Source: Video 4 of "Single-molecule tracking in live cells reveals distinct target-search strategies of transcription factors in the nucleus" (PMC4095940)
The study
The authors image single nuclear proteins in living human U2OS (osteosarcoma) cells and ask how gene-regulating factors move through the nucleus while searching for their targets. Proteins are fused to Dendra2, a fluorescent protein converted from green to red by weak 405 nm pulses, so that only about one molecule is visible at a time. Free Dendra2, histone H2B, c-Myc and P-TEFb are compared.

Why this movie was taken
It is an example of raw single-molecule data for c-Myc, a DNA-binding transcription factor, fused to Dendra2 and expressed by transient transfection. Left panel: raw camera image (greyscale) of a small region of the nucleoplasm; the signal is converted Dendra2 excited at 561 nm, over camera noise and background. A molecule that moves during the exposure gives a blurred spot. Right panel: the track (green line) reconstructed by the localization and tracking software. Exposure 10 ms plus 0.5 ms dead time, so 10.5 ms per frame; the printed clock runs from 0 to 378 ms. Scale bar 1 µm.

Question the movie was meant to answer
How does an individual c-Myc molecule move in the nucleoplasm, and can its path be followed from frame to frame?

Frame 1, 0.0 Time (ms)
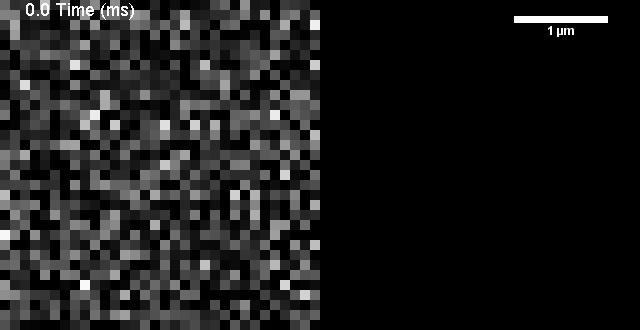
The system is a patch of nucleoplasm about 3.4 µm across in a living U2OS cell, where c-Myc searches for its binding sites. From other work, c-Myc pairs with Max through its helix-loop-helix/leucine zipper, and the dimer's basic regions grip E-box DNA, mostly at promoters and enhancers, where it recruits cofactors such as P-TEFb. Between these contacts it must travel through crowded chromatin by thermal motion, with probably brief, non-specific DNA binding along the way. How widely it roams, and how often it pauses, sets how quickly it finds a gene.

The experiment probes that search one molecule at a time. Most c-Myc–Dendra2 should be unconverted and therefore invisible at 561 nm, so this patch may hold many c-Myc molecules that we cannot see.

At 0 ms no converted c-Myc is detectable here. A single emitter should spread its light over two or three neighbouring pixels (roughly 250 nm), or more if it moves during the 10 ms exposure, whereas the bright values here are mostly isolated pixels, as expected of camera noise. The software has drawn no track either. A very fast or out-of-focus molecule could still be hidden in this background.

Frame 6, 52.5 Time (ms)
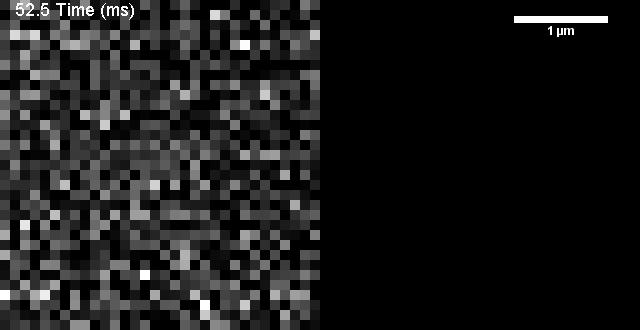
Still no converted c-Myc is detectable in this patch of nucleoplasm through 52.5 ms. Bright pixels change position at random from one 10.5 ms exposure to the next, and no track has been drawn. A c-Myc held on chromatin would keep lighting the same small cluster of pixels in successive frames, so no converted, in-focus molecule appears to be stably bound here. This says nothing about the unconverted c-Myc, which probably continues its search unseen.

A freely diffusing molecule is harder to exclude. If c-Myc moves at roughly 10 µm²/s, a plausible value for a mobile nuclear protein, it would travel about 0.6 µm per frame, smearing its few photons and soon leaving the thin focal layer. The dark interval reflects sparse photoconversion, and it helps the experiment: a spot appearing next could be followed with little risk of confusing it with a neighbour.

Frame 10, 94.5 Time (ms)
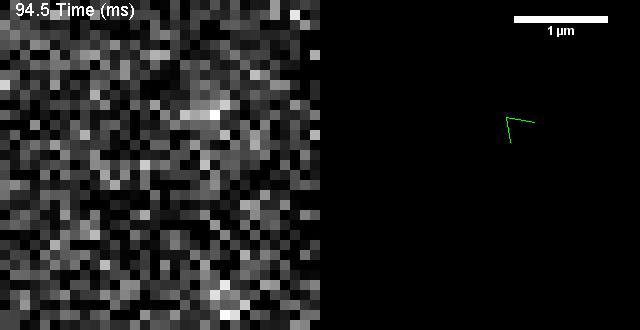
A c-Myc molecule is now detectable and is being followed as it moves through the nucleoplasm. The software starts a track at 73.5 ms, then records steps of about 0.30 and 0.27 µm, with a turn of roughly 110° between them. A histone H2B molecule held in chromatin in this study's own example moves only about 0.06 µm per exposure and never more than about 0.11 µm, so this c-Myc is probably unbound, being turned by thermal collisions or brief contacts. Two steps imply roughly 2 µm²/s, slower than my earlier illustrative 10 µm²/s, but too few to define its diffusion.

The camera first shows the emitter only at 94.5 ms, as faint light spread over about half a micrometre, as expected if the molecule moves while its few photons are collected. It lies about 0.1 µm from where the track began 21 ms earlier, rather than at the track's present tip, so the drawn track may run ahead of the camera image; these first two steps then still have to appear in the raw data.

A second, untracked cluster about 2 µm away is as strong as the followed one at 94.5 ms, with a weaker hint nearby at 84 ms. It is probably another converted c-Myc.

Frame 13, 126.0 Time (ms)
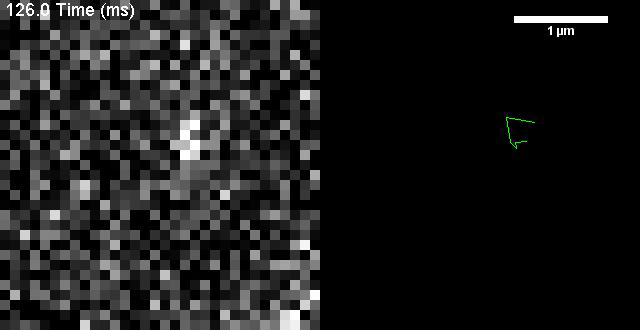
The followed c-Myc molecule appears to have slowed along its track and is now exploring a small neighbourhood of the nucleoplasm. After its two steps near 0.3 µm, the track adds three of only about 0.09, 0.08 and 0.13 µm, with a reversal. These give an apparent 0.2 µm²/s, about eightfold lower, part of which may be localization error. Brief non-specific DNA contact, crowding in a chromatin pocket or chance short steps could each explain this; specific binding cannot be inferred from three steps.

The raw signal supports one real emitter, clustered in every exposure from 94.5 to 126 ms. It shifts about 0.3 µm, then 0.25 µm, then roughly 0.1 µm, matching the size and direction of the track's first three steps two frames late. The drawn track therefore runs about 21 ms ahead, and its first point belongs to the 94.5 ms spot.

The untracked cluster persists at 105 ms, fades at 115.5 ms, and at 126 ms a bright cluster lies roughly 0.8 µm away at the margin of the field. This is either a second c-Myc moving faster than the followed one, or two different molecules. Both readings mean that the followed emitter is not alone, but it stays well separated.

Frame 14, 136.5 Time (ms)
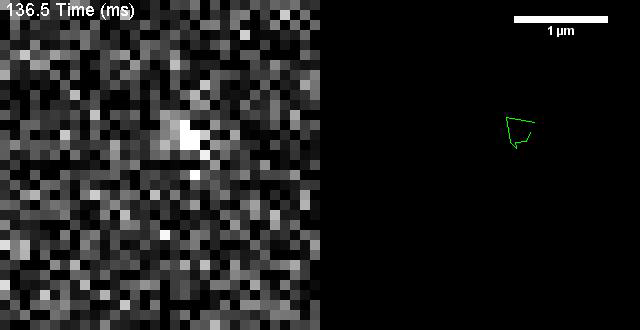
The followed c-Myc molecule stays slow, moving little between these two exposures. Its raw signal, stretched over about 0.4 µm at 126 ms, now packs most of its light into a bright core about 0.2–0.3 µm across, with its centre shifting by less than 0.1 µm. A molecule that drifts less while the camera collects its photons would look like this, though moving closer to focus could also brighten and sharpen it. The small shift matches the track's 0.08 µm step about two frames late, supporting the 21 ms lag.

The track adds a step of about 0.10 µm, its fourth short one, keeping the apparent diffusion near 0.2 µm²/s. A pause is suggested but not established: an ordinary random walk with the mean step of these six would contain such a run about once in fifteen tries. Firm anchoring does not fit either, since the four steps carry c-Myc about 0.25 µm, whereas the chromatin-held H2B of this study drifts no more than about 0.14 µm over four exposures. Slow local diffusion, with or without fleeting DNA contacts, remains the best description. The path also curls back to within about 0.12 µm of its start, which a single random walk can easily do.

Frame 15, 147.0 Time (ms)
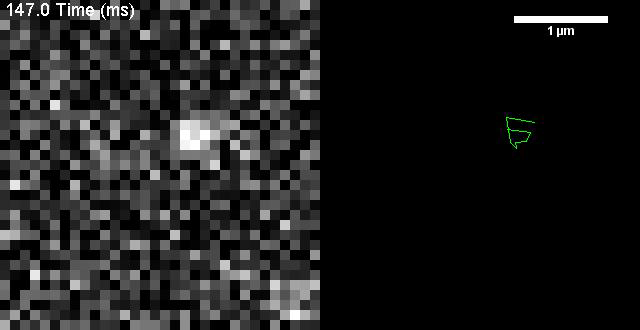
The track shows the followed c-Myc leaving its run of short steps. After four of them it jumps about 0.25 µm, more than twice the largest step of the chromatin-held H2B in this study, so it is mobile here. The jump would be very rare for a walker fixed at 0.2 µm²/s, but that figure was taken from the shortest steps; all seven steps also fit one walker at about 0.9 µm²/s. Release from a brief chromatin contact or a crowded pocket is therefore possible, not shown. The whole path still fits within about 0.35 µm, and the jump brings it within roughly 0.15 µm of two places it visited earlier. Such revisiting could let c-Myc sample the same chromatin repeatedly, but eight positions cannot separate local confinement from ordinary diffusion.

The raw emitter has not made this jump. It stays compact and shifts only about 0.1 µm, matching the track's step from two frames earlier. If the 21 ms lag holds, the jump should reach the camera panel near 168 ms.

About 2 µm away, a broad untracked cluster is present again close to where one lay at 126 ms, after being undetectable at 136.5 ms. It is probably a second c-Myc at the edge of the field, flickering or moving in and out of view, and is too far away to be the followed molecule.

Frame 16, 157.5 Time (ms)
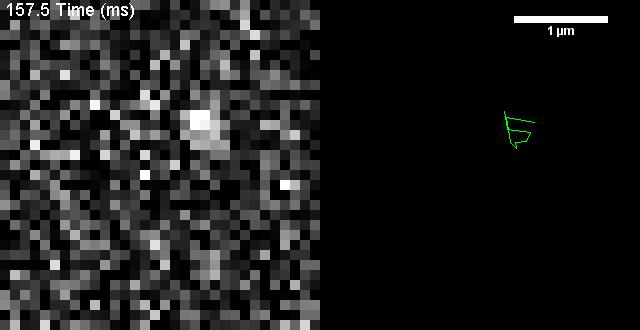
The followed c-Myc keeps moving quickly along its track: a step of about 0.20 µm follows the earlier 0.25 µm jump, with a turn of roughly 70°. Together these two steps imply about 1.2 µm²/s, closer to its first moves than to the run of short steps. A brief slowdown, perhaps a short chromatin contact, followed by renewed diffusion would look like this, but so would chance variation in one random walk. The molecule ends within about 0.1 µm of its second tracked position, in a path now about 0.4 µm across, so it has re-explored the same nucleoplasm.

The raw emitter moves only about 0.15 µm, in the direction of the track step drawn 21 ms earlier, so the lag still holds and the jump has not reached the camera panel. Its bright core with a dimmer skirt on one side suggests some movement during the exposure.

The cluster at the edge of the field, seen at 126 and 147 ms, is no longer detectable. It was too strong in both exposures to be camera noise, so a second c-Myc probably left the field or the focal layer, or went dark.

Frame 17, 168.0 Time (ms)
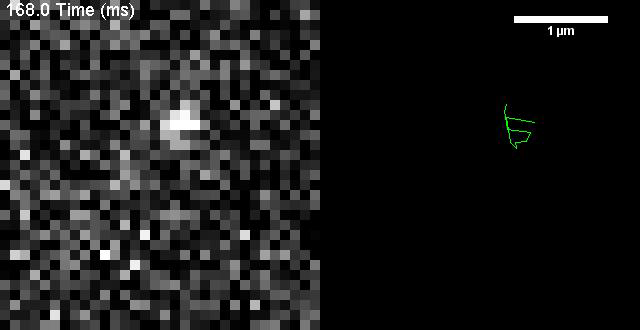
The followed c-Myc's jump after its run of short steps now appears in the camera data. Its raw signal shifts by roughly 0.25 µm in one exposure, in the direction of the 0.25 µm track step drawn 21 ms earlier and at the predicted time. That shows the jump was real movement of one molecule; whether it was let go by chromatin or a crowded pocket, or simply took a longer random step, the camera cannot tell. Its light now spreads unevenly over about 0.4 µm, as expected if c-Myc moved during the exposure, although low photon numbers can also distort a spot.

The track adds only about 0.08 µm, which may be little more than localization error: even a chromatin-held H2B in this study shows apparent steps of that size. After two longer steps, one short one need not mean c-Myc has been caught again; free diffusion often gives such steps by chance. This step carries it slightly beyond nucleoplasm it had already covered, widening the path to nearly 0.5 µm, so any confinement is looser than the earlier, smaller path suggested.

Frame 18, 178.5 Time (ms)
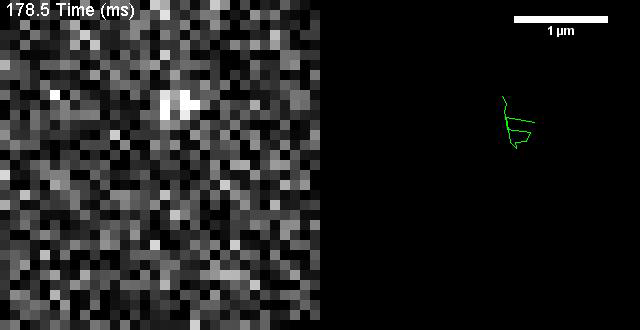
The followed c-Myc keeps moving into nucleoplasm it has not yet visited on this track. Its raw signal shifts about 0.2 µm in one exposure, matching in size and direction the track step drawn 21 ms earlier. This is the second longer step in a row seen in the camera data, so its return to larger steps is real, whatever made the earlier ones short.

The track adds about 0.10 µm, the third step in roughly the same direction, widening the path to nearly 0.6 µm. This weakens the idea of tight confinement, although its last two steps are again as short as those in the earlier run, so slowing by a new chromatin contact remains possible. Three aligned steps are common by chance in diffusion and need not mean directed transport.

The light forms two bright patches about 0.3 µm apart. Movement during the exposure and few photons probably explain this; the patches are too close to show that a second c-Myc is present.

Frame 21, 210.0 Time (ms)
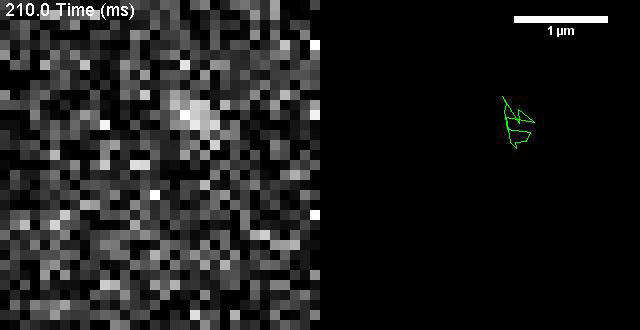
The followed c-Myc breaks out of its short run of small steps and swings back through nucleoplasm it has already crossed. The track adds steps of about 0.33, 0.14 and 0.22 µm with sharp turns, about 1.4 µm²/s, so lasting capture by chromatin now looks unlikely. Thermal motion deflected by crowding or fleeting DNA contacts would produce such a path.

The camera first shows two shifts of 0.1 µm or less, then one of about 0.3 µm at 210 ms, matching the longest track step 21 ms after it was drawn. The light then lacks a sharp core and is stretched along the direction of travel without losing total intensity, as expected if c-Myc crossed several pixels during the exposure rather than fading or leaving focus.

After 13 steps totalling about 2.3 µm, the track ends within about 0.05 µm of its start. Repeated local sampling would give such a path, but a free walker with the same steps stays within so small an area roughly once in eight tries, so chance remains possible, and a two-dimensional track cannot show whether c-Myc returned to the same depth.

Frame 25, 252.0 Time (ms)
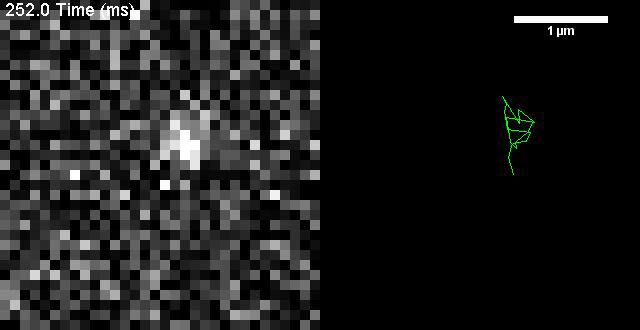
The followed c-Myc leaves the nucleoplasm it has been revisiting and enters a new stretch. Its track adds steps of about 0.12, 0.23, 0.15 and 0.19 µm, ending roughly 0.6 µm from where it stood at 210 ms and widening the path to about 0.85 µm. This weakens my earlier suggestion of repeated local sampling: c-Myc may have lingered by chance, or briefly in a chromatin pocket, before wandering off. The steps imply about 0.75 µm²/s, so it is mobile throughout, and four fairly aligned steps can arise in a random walk without directed transport.

The camera signal shifts about 0.17 and then 0.22 µm in the last two exposures, matching the track steps drawn 21 ms earlier; the move into new territory should therefore appear there by 273 ms. The signal weakens at 241.5 ms and recovers at 252 ms, perhaps through movement in depth or Dendra2 flicker. Staying detectable for about 160 ms argues against sustained diffusion near 10 µm²/s.

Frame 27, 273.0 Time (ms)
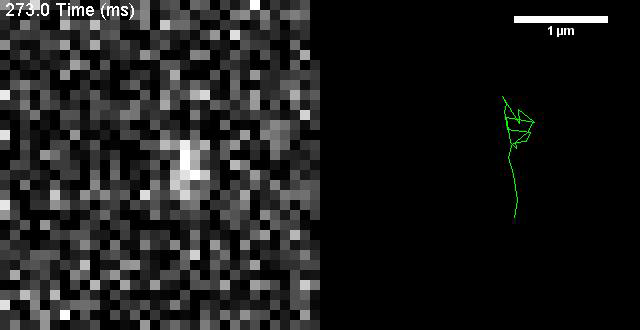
The followed c-Myc carries on away from the nucleoplasm where it lingered. Its track adds steps of about 0.27 and 0.20 µm, widening the path to roughly 1.3 µm. The steps imply about 1.3 µm²/s, so neither stable chromatin binding nor tight confinement fits this phase.

The last six steps point broadly the same way and carry it about 1 µm. A random walk with steps this size would go that far only about once in a hundred tries, but picking out the straightest stretch afterwards makes it less surprising. A channel of looser chromatin could guide such a path; motor transport is not needed to explain it.

The camera now confirms the departure: the emitter shifts by about 0.1–0.15 µm in each exposure, in the track's direction, and at 273 ms lies within about 0.1 µm of the track's position at 252 ms, as the 21 ms lag predicts. Its light, compact at 262.5 ms, then stretches along the direction of travel, probably from movement during the exposure.

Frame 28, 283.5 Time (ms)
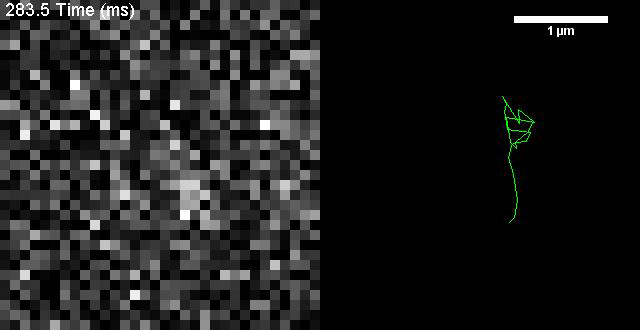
The followed c-Myc takes one of its longer strides in the camera data, moving farther from the nucleoplasm where it lingered. Its signal shifts by about 0.3 µm in one exposure and arrives within roughly 0.1 µm of where the track stood at 262.5 ms. This matches the 0.27 µm track step drawn 21 ms earlier, so the fast part of the departure is supported by the raw data. The light is dimmer and spread over about 0.4 µm, as expected if a mobile c-Myc shares its few photons among many pixels during the exposure. Drift out of focus or Dendra2 flicker could also contribute.

The track adds only about 0.08 µm, bending by roughly 40° and widening the path only slightly. c-Myc may have met chromatin or a crowded region again, but localization error or a chance short step explains this equally well. A run of short steps, with the camera signal becoming compact and stationary, would be needed to argue for another pause.

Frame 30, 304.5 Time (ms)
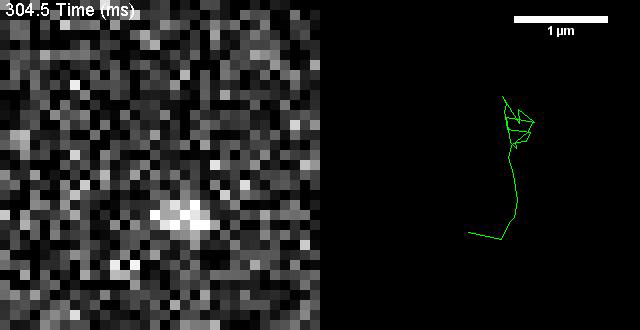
The followed c-Myc stays mobile rather than settling into another pause. After the short, bent step, its track adds about 0.19 µm and then 0.36 µm, the longest step so far, with a turn of roughly 80° between them. These imply about 2 µm²/s, so the preceding short step was probably chance or a fleeting contact. The turn also ends the straight run, which fits diffusion better than guided travel; a channel of looser chromatin remains only a guess.

The camera supports continued movement, shifting about 0.1 and then 0.15 µm and ending near the track's 283.5 ms position, although the individual step sizes match less well here. The light is compact at 294 ms, then brighter and spread over about 0.6 µm at 304.5 ms. Motion during the exposure could spread it, while refocusing or Dendra2 flicker could brighten it; an overlapping second c-Myc cannot be excluded. If the lag holds, the longest jump should reach the camera near 325.5 ms.

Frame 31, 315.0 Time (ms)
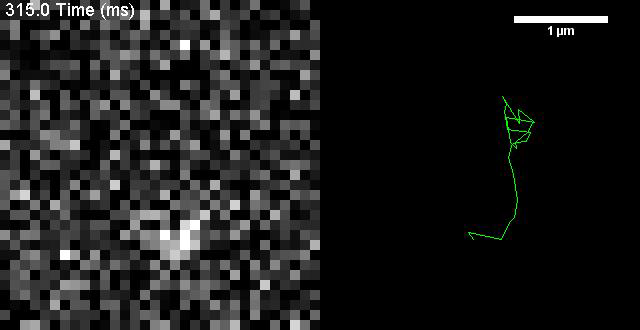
The followed c-Myc turns back after its longest jump. Its track adds only about 0.09 µm, bending by roughly 140°, so it recovers little of the 0.36 µm it had just covered. Such a reversal is ordinary in a random walk and further weakens the idea of guided travel. A collision with dense chromatin or a fleeting DNA contact could also produce it, but one short step near the localization error cannot show that c-Myc has been caught.

The camera still shows a mobile molecule: its signal shifts about 0.2 µm, matching the size and direction of the 0.19 µm track step drawn 21 ms earlier, and ends within roughly 0.1 µm of the track's 294 ms position. This restores the step-by-step agreement that was poorer at 304.5 ms. The light is uneven, with a bright elongated core and a dimmer skirt extending toward where the longest jump should lead. c-Myc may have begun that move during the exposure, though noise could produce the same shape.

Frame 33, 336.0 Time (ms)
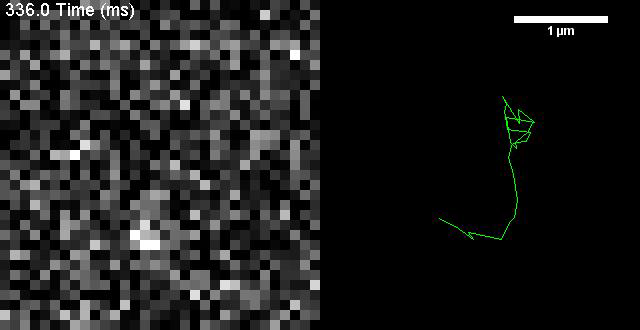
The followed c-Myc's longest jump now appears in the camera data, so it was real movement. Its signal shifts by roughly 0.35–0.4 µm at 325.5 ms, at the time the 21 ms lag predicted. At 336 ms it moves back only about 0.1 µm, matching the track's short reversal, and its light is confined to a smaller core although there is less of it in total. c-Myc may have paused on chromatin for one exposure, but a chance short step explains this as well.

The track shows no lasting capture: c-Myc turns again and takes steps of about 0.24 and 0.20 µm in nearly the same direction, into unvisited nucleoplasm. These imply about 1.2 µm²/s, within its usual mobile range, and two aligned steps are ordinary in diffusion.

No second converted c-Myc is detectable in the rest of the field in these exposures, so there is little risk that the track has switched to a neighbour.

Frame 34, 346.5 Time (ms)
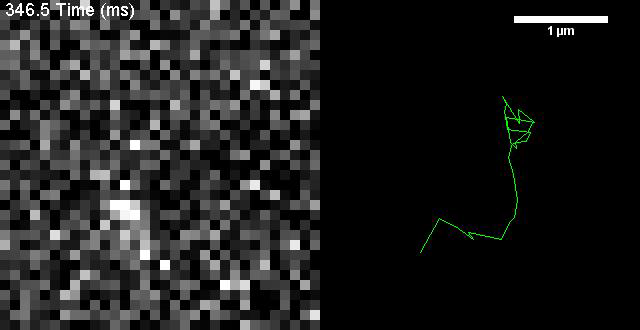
The followed c-Myc keeps roaming: its track adds the longest step so far, about 0.42 µm, after a turn of roughly 90°, and now spans about 1.9 µm. At about 1.2 µm²/s a step this long should occur about three times in a hundred, so one among 26 is unremarkable and needs no faster state or transport.

The camera supports renewed movement after the compact spot at 336 ms, so any chromatin contact there was very brief. The brightest core shifts by about 0.35 µm, more than the 0.2 µm or so predicted by the lag, but in broadly the right direction. A dimmer tail reaches back toward the previous position, making a streak about 0.6 µm long, as expected if c-Myc moved during the exposure; chance noise may lengthen it. If the lag holds, the longest step should reach the camera near 367.5 ms.

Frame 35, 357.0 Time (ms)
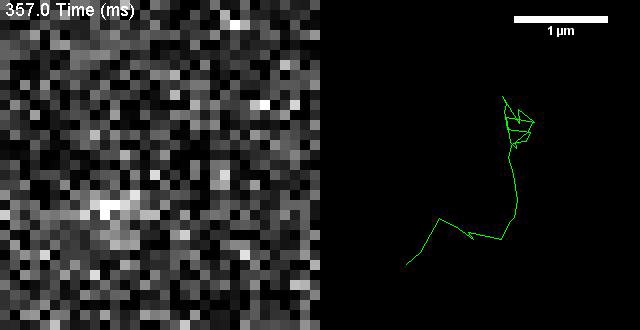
The followed c-Myc continues outward into unvisited nucleoplasm rather than being caught after its longest step. The track adds about 0.20 µm, bending by only about 20°, and now spans roughly 2.1 µm. The last two steps imply about 2.6 µm²/s, somewhat high for this molecule but unremarkable for a pair that includes its longest step. Ordinary diffusion explains two nearly aligned steps without guided transport.

The camera agrees better here than at 346.5 ms: the brightest core shifts by about 0.2 µm, matching in size and broadly in direction the track step drawn 21 ms earlier. The light as a whole lies within about 0.1 µm of the track's 336 ms position. A dimmer skirt extends about 0.3 µm from the core, broadly toward the longest step; c-Myc may have begun that move during the exposure, but noise or defocus could produce it too. The longest step itself has not yet appeared in the camera data and is still expected near 367.5 ms.

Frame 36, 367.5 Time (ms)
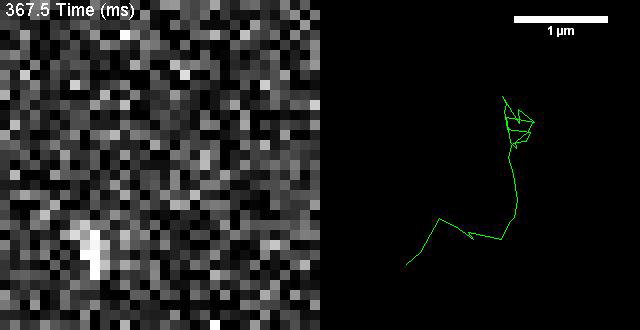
The followed c-Myc makes its longest tracked move in the camera data, so it is still searching rather than held on chromatin. Its raw signal shifts by about 0.45 µm in one exposure, closely matching the size and direction of the 0.42 µm track step drawn 21 ms earlier, and arrives within about 0.1 µm of the track's 346.5 ms position. Its light is more concentrated than at 357 ms, though not greater in total, so it may lie nearer to focus. It forms a streak about 0.5 µm long, tilted by roughly 40° or more from the line of travel; movement during the exposure could stretch it, but few photons could too.

The track adds no point for the first time since it began. c-Myc has neither stopped nor bleached by 367.5 ms, since its emitter is plainly visible. If the lag holds, the last drawn position belongs to 378 ms, when the camera signal should move a further 0.2 µm. Why the track ends there (bleaching, loss of focus or simply the clip's end) cannot be told from this frame.

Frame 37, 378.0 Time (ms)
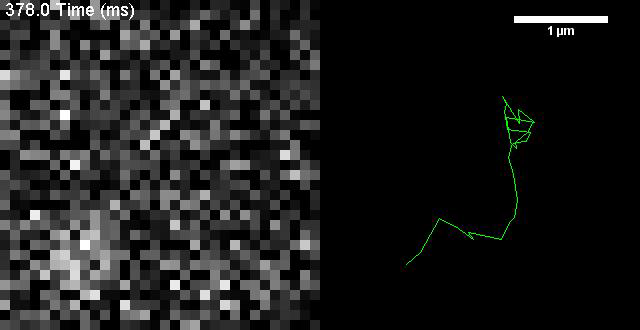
The followed c-Myc is still moving and probably slipping out of the focal layer. Its light loses its bright core and spreads into a patchy halo about 0.7 µm across, yet the total light is not reduced, as expected if the molecule moves in depth rather than bleaches; fast motion within the exposure could contribute. The halo's centre lies roughly 0.15 µm farther along, close to the predicted 0.2 µm, and within about 0.15 µm of the track's last position. The 21 ms lag thus holds to the end.

The track adds nothing, and its last point fits this exposure, the clip's last. Whether c-Myc would have been lost next is unknown.

Over about 0.28 s, 27 steps average roughly 1.1 µm²/s: this molecule could be followed as it lingered, then wandered across 2 µm without lasting capture. In this study's own examples, chromatin-held H2B gives an apparent 0.1 µm²/s and free Dendra2 at least about 3 µm²/s, so this c-Myc lies between them. Brief chromatin contacts remain a guess, and one path cannot define how c-Myc searches in general; that needs many tracks.

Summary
C-Myc reaches its DNA sites by thermal motion through crowded chromatin; from other work, it pairs with Max, prefers E-boxes and also binds other DNA (PMC4242493). Most c-Myc–Dendra2 here is probably unconverted and unseen. No converted molecule is detectable through 52.5 ms. From 94.5 ms the camera shows one recurring emitter. The track starts at 73.5 ms and runs 21 ms ahead, so the times below are camera times. c-Myc takes two steps near 0.3 µm, four of only about 0.08–0.13 µm (126–157.5 ms), then a 0.25 µm jump at 168 ms. It criss-crosses a patch about 0.6 µm wide until roughly 250 ms, departs fairly straight for about 1 µm, then turns and wanders on, making its longest move, about 0.42 µm, at 367.5 ms. At 378 ms its light spreads into a halo without fading overall, probably because it is leaving focus. The 27 steps average roughly 1.1 µm²/s, with no lasting capture on chromatin. A second, untracked emitter, or two, appears about 2 µm away between about 94.5 and 147 ms and is then lost at the edge of the field.

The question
This c-Myc molecule moves by irregular steps of about 0.07–0.42 µm per 10.5 ms, lingering locally and then roaming to end about 2.1 µm from its start. Ordinary diffusion explains this without directed transport: its step sizes fit one random walk. It is clearly not held: in this study's own examples a chromatin-bound H2B never steps more than about 0.11 µm, while free Dendra2 steps up to about 0.7 µm. The path can be followed: the emitter is above noise in all 28 exposures from 94.5 ms and, once the lag is allowed for, stays within about 0.2 µm of the track, with matching steps at 168, 325.5 and 367.5 ms. The movie therefore answers followability clearly for one molecule, but the manner of movement only partly. A single two-dimensional path cannot establish a diffusion type, binding or c-Myc's general search strategy.

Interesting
1. c-Myc slows for about 40 ms, to roughly 0.2 µm²/s, then speeds up. This could be a fleeting DNA contact or crowding, but confidence is low: a single random walk at 1.1 µm²/s contains such a run nearly once in five tries. It drifts 0.25 µm meanwhile, more than bound H2B does in the same time, so firm holding is unlikely. Test whether such slow runs become rarer in many tracks of a c-Myc mutant unable to bind DNA.

2. c-Myc recrosses one patch for about 150 ms, then leaves it. The path is clear, but a chromatin pocket is only a guess; a free walker with the same steps stays that local about once in ten tries. Test by imaging chromatin density alongside many tracks, and compare turning angles with simulated diffusion.

3. c-Myc averages about 1.1 µm²/s, far below the roughly 50 µm²/s measured by fluorescence correlation for free eGFP in human nuclei (PMC2660426). Most of that gap probably comes from the method: free Dendra2 tracked in this study's example averages only about 3 µm²/s or a little more, since blur and loss from focus favour slow molecules. The fairer difference is about threefold, which brief contacts, larger complexes or chance between two molecules could explain. Test with shorter, stroboscopic exposures, correction for loss from focus, and many tracks of free Dendra2 and DNA-binding mutants.

